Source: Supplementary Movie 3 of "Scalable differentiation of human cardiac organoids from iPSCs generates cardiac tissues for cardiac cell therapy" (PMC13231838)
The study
The authors differentiate human induced pluripotent stem cells (line NP0040-8) into cardiac organoids, in 96-well plates or stirred bioreactors, and examine their cells, structure, electrical behaviour and use as grafts in infarcted pig hearts.

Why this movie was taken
Organoids were shipped uncooled by any freezing step for 48 h, rested at 37 °C, then placed on a high-density microelectrode array (64 × 64 electrodes, 60 µm pitch, 3.8 × 3.8 mm). "Control" presumably means maturation medium without added drug. Left: raw voltage traces (µV) from three electrodes (27.36, 26.36, 27.39), apparently those boxed in black at right. Right: the organoid on the array with an activity map; square colour gives peak-to-peak voltage (0 to 344 µV, purple low, yellow high). The green band, about 0.1 s wide, appears to mark the interval mapped. It advances about 0.1 s per frame, from about 0.4 to 9.9 s. The organoid's exact age is unsure (methods: 30 days).

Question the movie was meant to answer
What electrical activity, if any, does the organoid show at baseline, and where and when?

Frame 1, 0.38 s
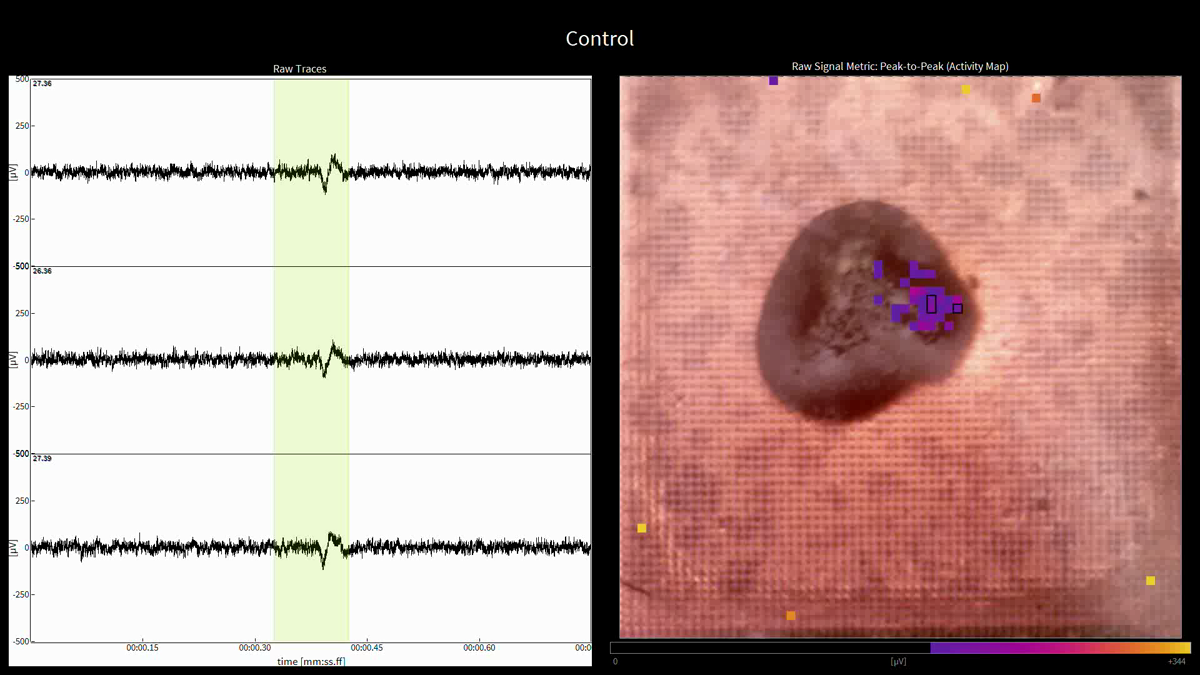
The organoid is a roughly 1.5 mm mass of iPSC-derived tissue containing cardiomyocytes, probably alongside stromal and endothelial-like cells. In cardiomyocytes generally, sodium and L-type calcium channels drive the action potential, gap junctions pass the current to neighbouring cells, and calcium entry triggers contraction. Immature iPSC-derived cardiomyocytes often pace themselves, through pacemaker current and calcium cycling. Electrodes beneath the tissue detect the summed extracellular currents, not membrane voltage itself. The recording asks whether tissue shipped for 48 h still fires without added drug, and where and how regularly.

The organoid is firing now. After a quiet baseline, all three electrodes record a dip to about −100 µV and a rebound to nearly +100 µV, lasting some 30 ms. Such a shape fits a depolarization passing through coupled cells; its near-simultaneity at sites up to about 190 µm apart argues against electrode noise. The detected activity forms a patch in one flank of the organoid. The rest may be electrically silent, poorly touching the array, or below the map's display cutoff, near 190 µV. Isolated high-amplitude squares away from the tissue are probably noisy electrodes. One event cannot establish a rhythm or pacemaker site.

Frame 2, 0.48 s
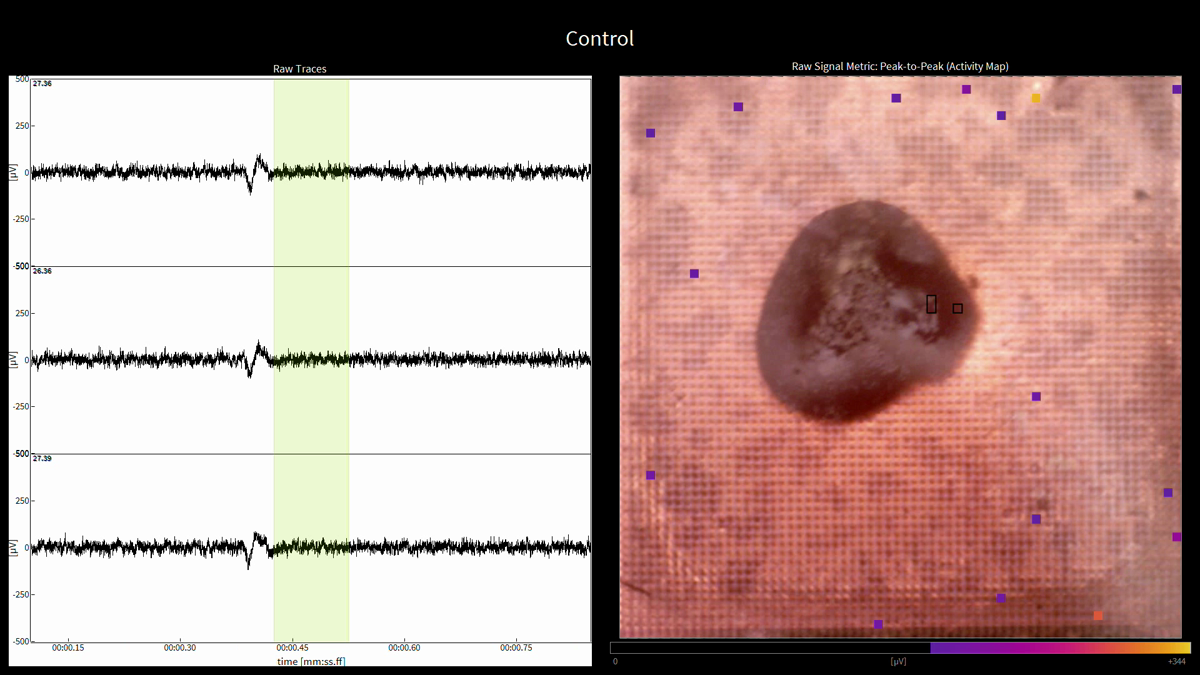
The organoid's cardiomyocytes have gone electrically quiet at the electrodes after their shared depolarization. In the newly mapped interval all three sites sit at baseline noise, and the whole active patch in the flank has dropped below the display cutoff. The patch therefore belonged to that one brief event. The scattered squares off the tissue have mostly changed position while the tissue has none, which supports reading them as noise.

Quiet here need not mean the cells are back at rest. In cardiomyocytes generally, L-type calcium current holds a plateau for hundreds of milliseconds; coupled cells at similar voltages drive little extracellular current between them, so these cells are probably in plateau or early repolarization. No repolarization wave stands out from the noise; it may be too slow and small, or filtered out.

The traces stay flat to about 0.85 s, so no second beat follows within roughly 0.45 s at these sites.

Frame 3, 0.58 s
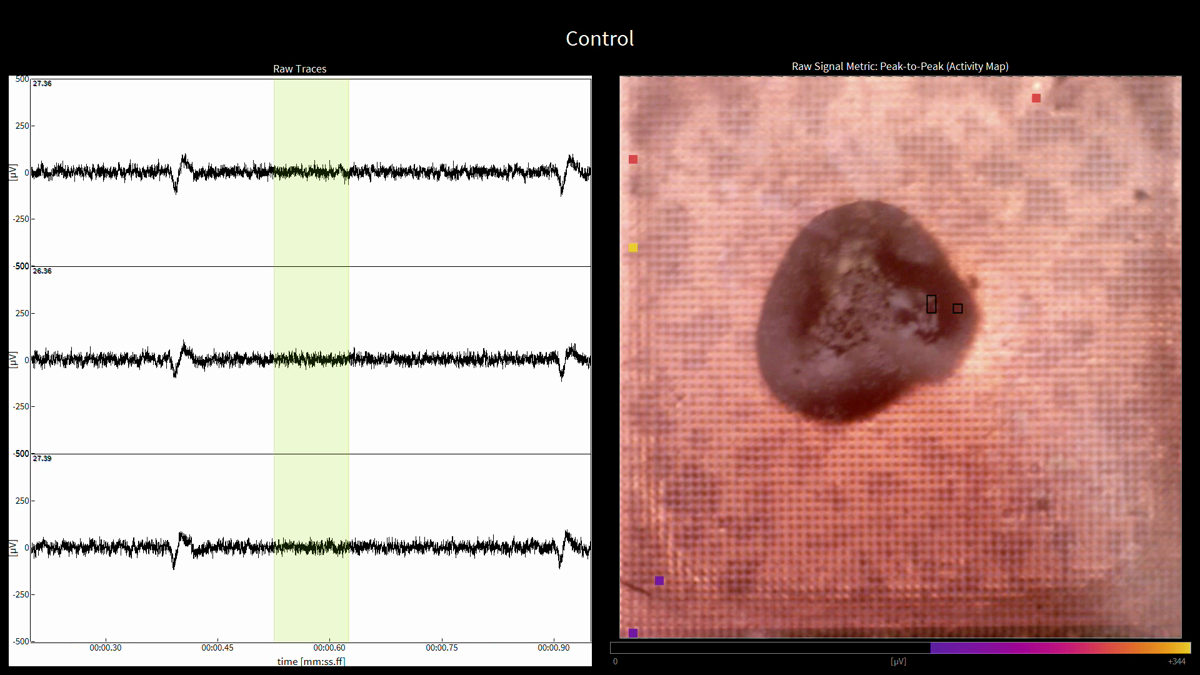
The organoid fires again without added drug. The traces now reach far enough ahead to show a second shared depolarization at about 0.91 s, some 0.52 s after the first, equivalent to roughly 115 beats per minute. All three sites repeat nearly the same dip and rebound, so a similar wavefront probably crosses this flank each time. This makes self-pacing likely, though one interval cannot show regularity, and three neighbouring sites cannot locate the pacemaker.

The newly mapped interval, about 0.53 to 0.63 s, lies between the beats, and the tissue remains below the display cutoff. The short cycle limits what this silence can hide: before the second upstroke the cardiomyocytes must repolarize enough for their sodium and calcium channels to recover. They are probably finishing their plateau or repolarizing here, followed by a slow diastolic drift toward threshold in the pacing cells. Neither step stands out from the noise.

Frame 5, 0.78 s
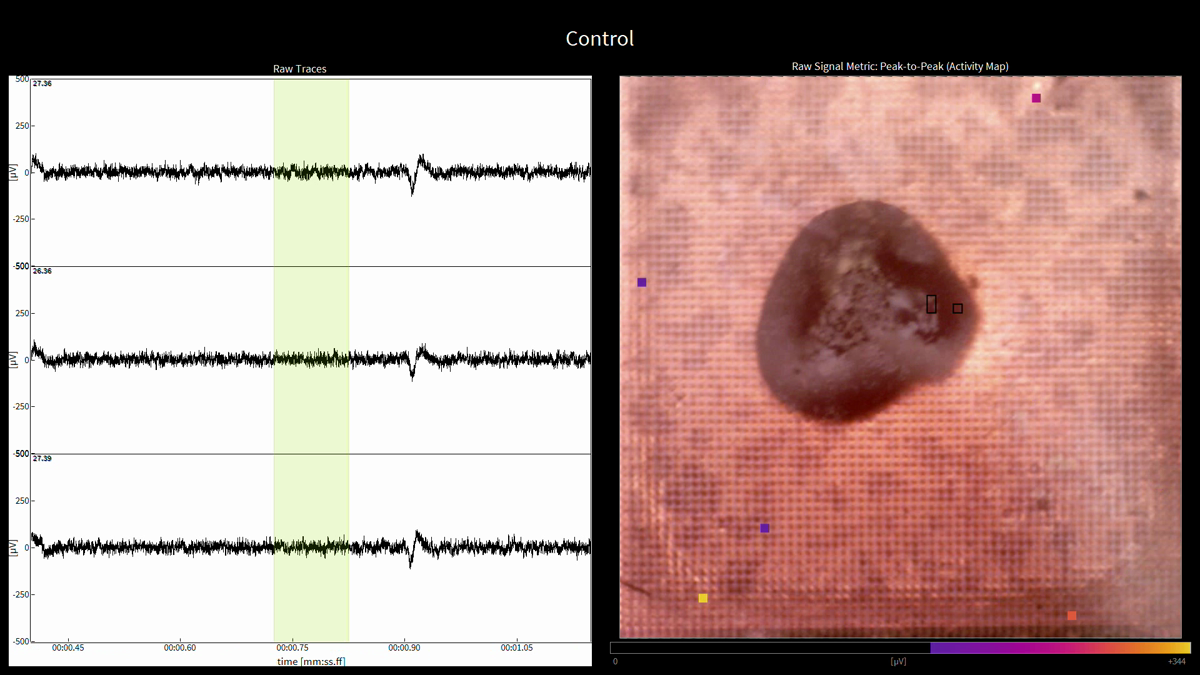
The organoid stays between beats. Its cardiomyocytes remain at baseline noise at all three sites, and no tissue electrode crosses the display cutoff in the intervals mapped from about 0.63 to 0.83 s. This last stretch ends only about 80 ms before the next upstroke, so most of these cells have probably repolarized and regained excitability, while pacing cells drift toward threshold through pacemaker current and calcium release.

No slow ramp precedes the sharp dip at 0.91 s. These sites may therefore be driven by pacing cells elsewhere, but a small ramp could be lost in noise or filtering. Conversely, the dip has no clear positive lead-in, which in cardiac tissue can mean activation starts nearby, so the origin stays open.

The traces now run to about 1.15 s and remain flat after that second beat, showing no early extra beat within some 0.2 s.

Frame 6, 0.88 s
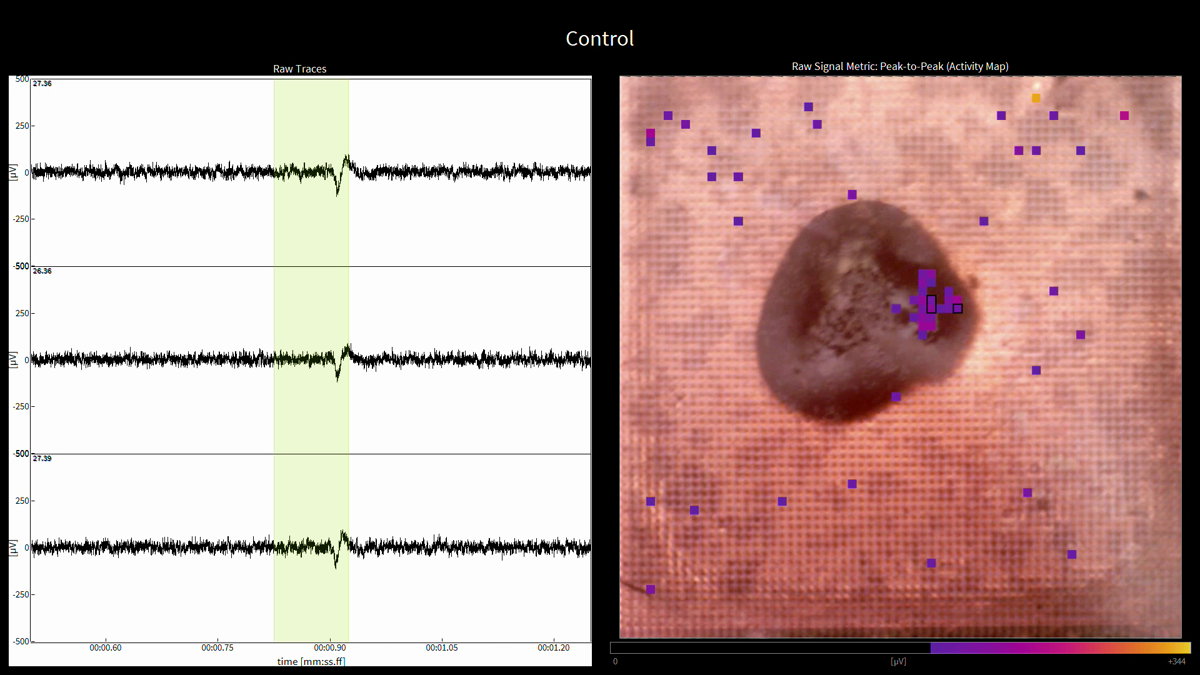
The organoid's second depolarization is now on the map, and it lights the same flank as the first. About two dozen neighbouring electrodes, spanning roughly 0.5 mm, cross the cutoff together in the interval holding the 0.91 s dip, so this patch of coupled cardiomyocytes fires as a unit. Most of these sites sit only just above the cutoff. The patch edge may therefore mark where signal or contact weakens rather than where excitable tissue ends.

The site nearer the organoid's margin (27.39) seems to dip and rebound a few milliseconds before the inner pair, about 180 µm away. If real, this suggests a wave moving inward at several cm/s, plausible for immature cardiomyocytes with modest sodium current and gap-junction coupling, but the lag is near the limit of reading.

Scattered off-tissue squares also increase, probably noise unrelated to the beat. The traces stay flat to about 1.25 s, so no third beat follows within 0.34 s.

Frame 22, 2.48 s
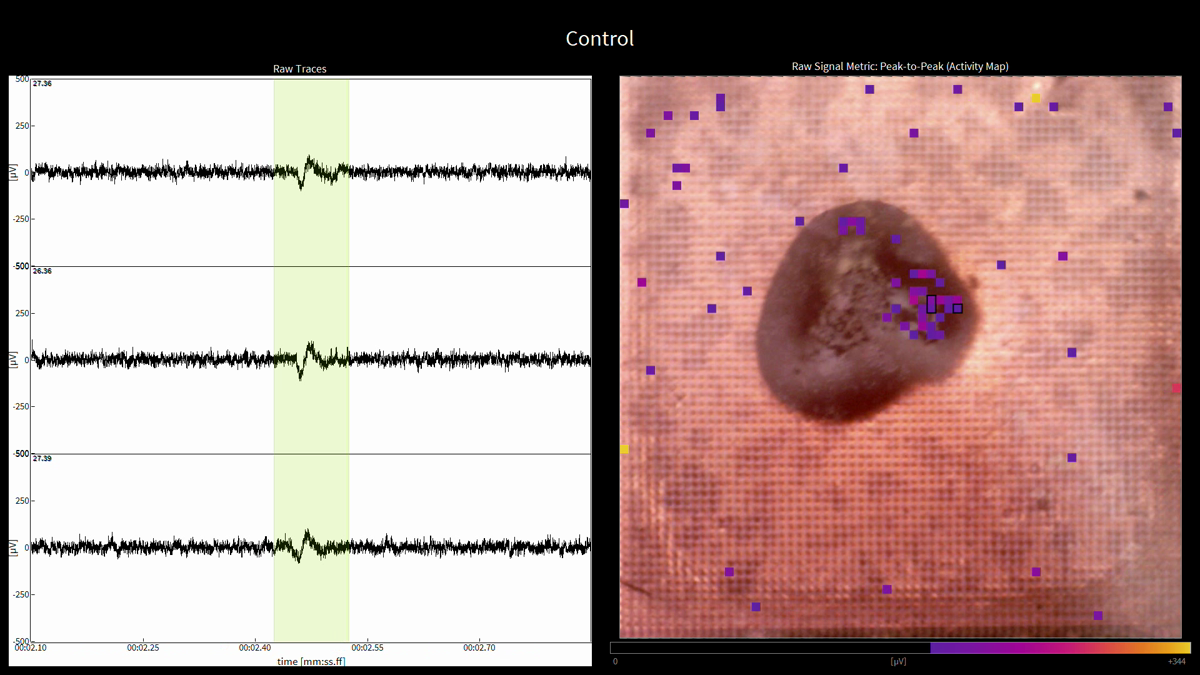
The organoid keeps a steady rhythm without added drug, the strongest sign so far of self-pacing. Depolarizations follow at 1.43, 1.94 and 2.46 s, each about 0.52 s after the last, with the tissue essentially silent between them. The pacing cells therefore reach threshold on a stable cycle, near 116 per minute.

The same flank fires each time, over a larger mapped area at 1.94 s and a patchier one at 2.46 s. With many sites just above the cutoff, small amplitude changes probably redraw this edge; the dips themselves stay within their earlier range.

A second group of cardiomyocytes about 0.8 mm away, under another margin, now joins the beat: three to six electrodes there cross the cutoff at 1.43, 1.94 and 2.46 s. After the 0.91 s beat, three cross in the next mapped interval, when the flank core has already fallen silent. The margin therefore probably fires after the flank, as expected if excitation spreads between them through coupled tissue.

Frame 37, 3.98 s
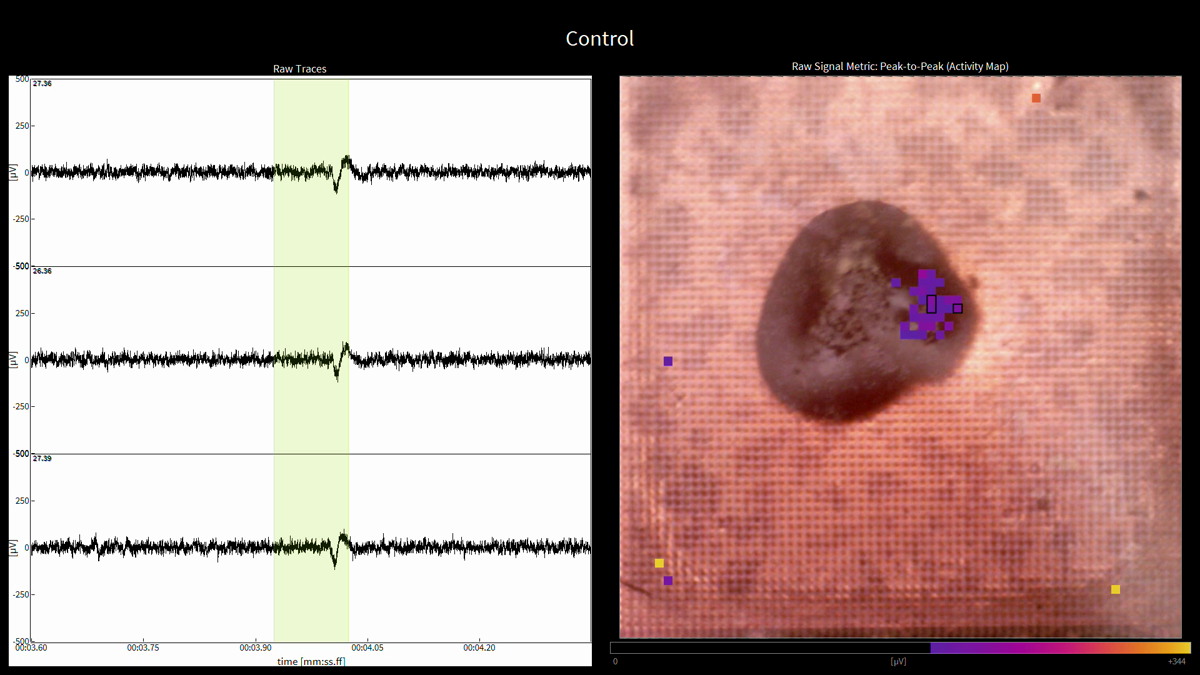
The organoid holds its rhythm without added drug. Depolarizations at 2.97, 3.49 and 4.01 s again fall some 0.52 s apart. Over about 3.6 s the cycle shows no clear drift, so the pacing cells probably balance their pacemaker current, calcium cycling and repolarization in much the same way each time.

The same flank's cardiomyocytes fire as a patch and fall silent between beats. The dips remain near −100 µV, so the upstroke currents show no decline. The patch reaches less far inward at 4.01 s, but the mapped interval ends right at the rebound, which can lower measured amplitude.

The distant margin joins the 2.97 s beat with about seven sites, but neither of the next two. Those two mapped intervals close within about 35 ms of the flank's dip, so if the margin fires after the flank its deflection would be cut off; it need not have failed to fire. A lone deflection at 26.36 near 3.3 s, missing from its neighbour, is probably noise, not an early beat.

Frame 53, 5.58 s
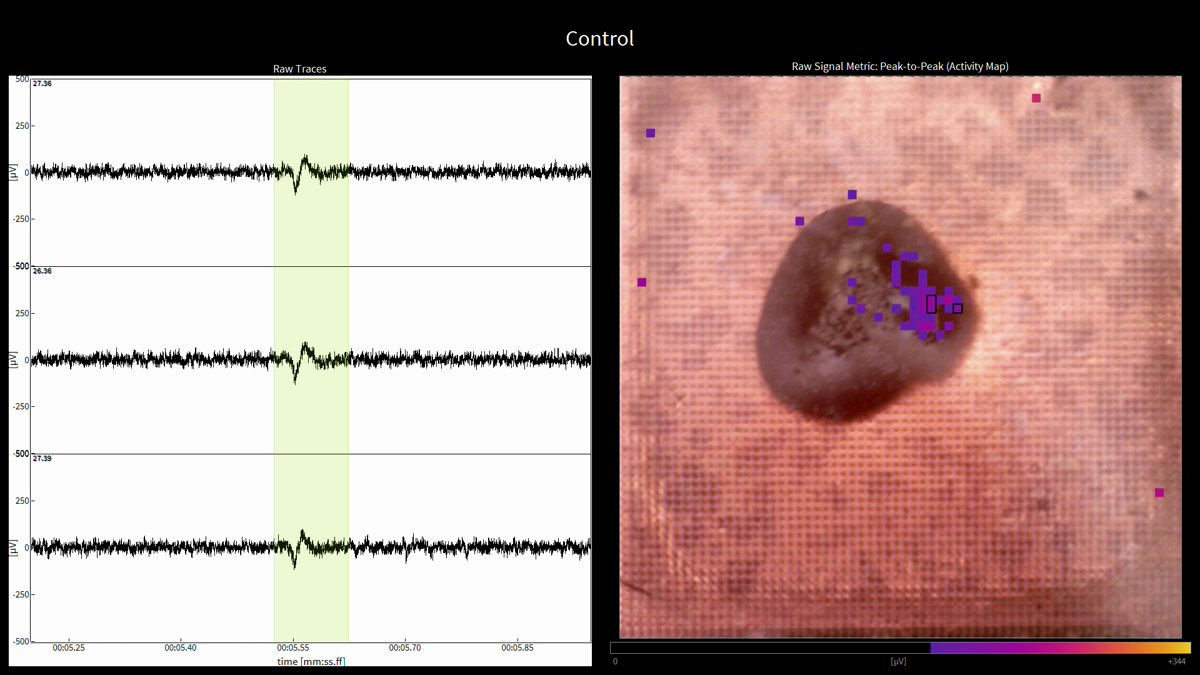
The organoid's rhythm is still steady without added drug. Depolarizations at 4.52, 5.04 and 5.55 s are some 0.52 s apart, and their dips still reach about −80 to −110 µV, so over ten cycles neither the pacing nor the upstroke currents show clear decline. The map looks weak at 4.52 s only because two mapped intervals split that beat.

Excitation now shows a direction. Just after the 4.01 s beat, about seven electrodes cross at the margin 0.8 mm away while the flank core is already silent. The margin joins at 4.52, 5.04 and 5.55 s too. In a slowed version of the same recording, with other electrodes traced, the dip at the 5.55 s beat reaches an inner site about 12 ms after the flank and the margin about 24 ms after it. That is roughly 4 cm/s, within the few cm/s reported for other cardiac organoids [PMC11838751] and fitting slow conduction through immature, gap-junction-coupled cardiomyocytes. The flank's outer site, 27.39, again leads the inner pair by a few milliseconds, supporting inward spread. Small later dips at 27.39 alone are probably noise, not extra beats.

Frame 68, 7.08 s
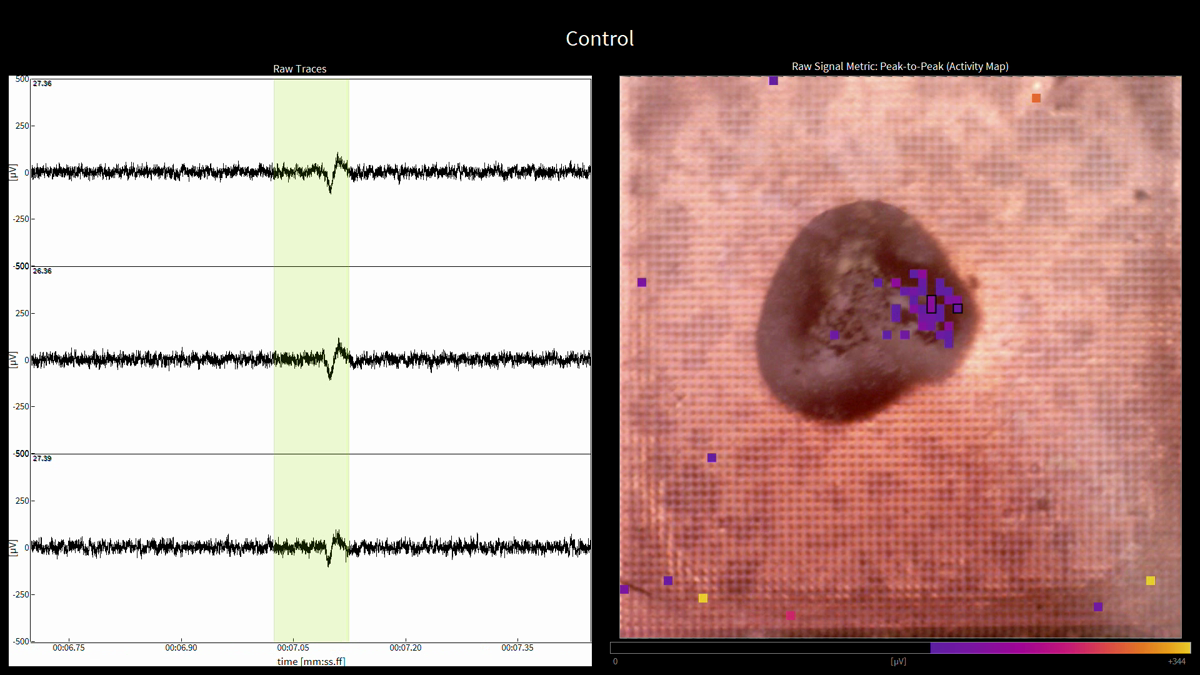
The organoid's pacing cells are still keeping the same cycle without added drug. Depolarizations at 6.07, 6.58 and 7.10 s are again some 0.52 s apart. Over 13 cycles since the first beat, the rhythm holds near 116 per minute, as expected if one stable pacemaker site, or a tightly coupled group, leads every time.

The flank's cardiomyocytes respond with the same dip and rebound, still reaching roughly −100 µV at 7.10 s, so excitability there shows no visible run-down. The same core of electrodes lights at each beat while outlying sites come and go, probably because their signals straddle the cutoff.

The margin 0.8 mm away joins strongly at 6.07 s, with about fifteen sites, weakly at 6.58 s, and not at 7.10 s. This follows the time left in each mapped interval after the flank fires, about 58, 43 and 27 ms. The slowed version of the recording shows the margin dipping about 24 ms after the flank at all three beats, so at 7.10 s its deflection is cut off and conduction has not failed.

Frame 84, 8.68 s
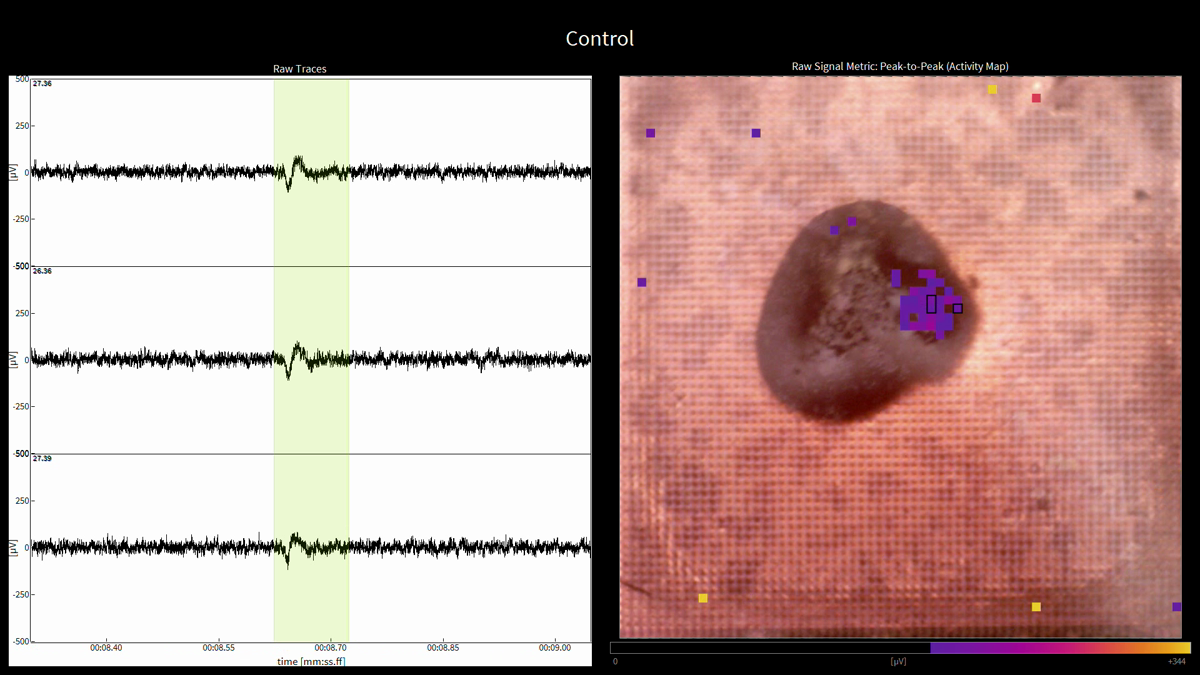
The organoid's pacing cells hold the same cycle without added drug. Depolarizations at 7.61, 8.13 and 8.64 s are some 0.52 s apart, 16 cycles since the first beat and still near 116 per minute. The dips remain close to −100 µV, so the flank's cardiomyocytes probably recover their sodium and calcium channels to a similar degree before each beat. The 7.61 s beat looks weak on the map only because it straddles two mapped intervals.

The flank patch is more compact at 8.64 s. Inward sites seen at 7.10 s have dropped out, as expected if their signals straddle the cutoff.

The margin 0.8 mm away keeps following the flank. Right after the 7.10 s beat, four sites there cross once the flank has fallen almost silent; three cross after 7.61 s, about four at 8.13 s and two at 8.64 s, but none during a noise burst between beats near 8.48 s. In the slowed version of the recording its dip trails the flank by about 25 ms at 7.61 and 8.13 s. Of these two regions the flank therefore leads, so the pacemaker probably lies in it or closer to it.

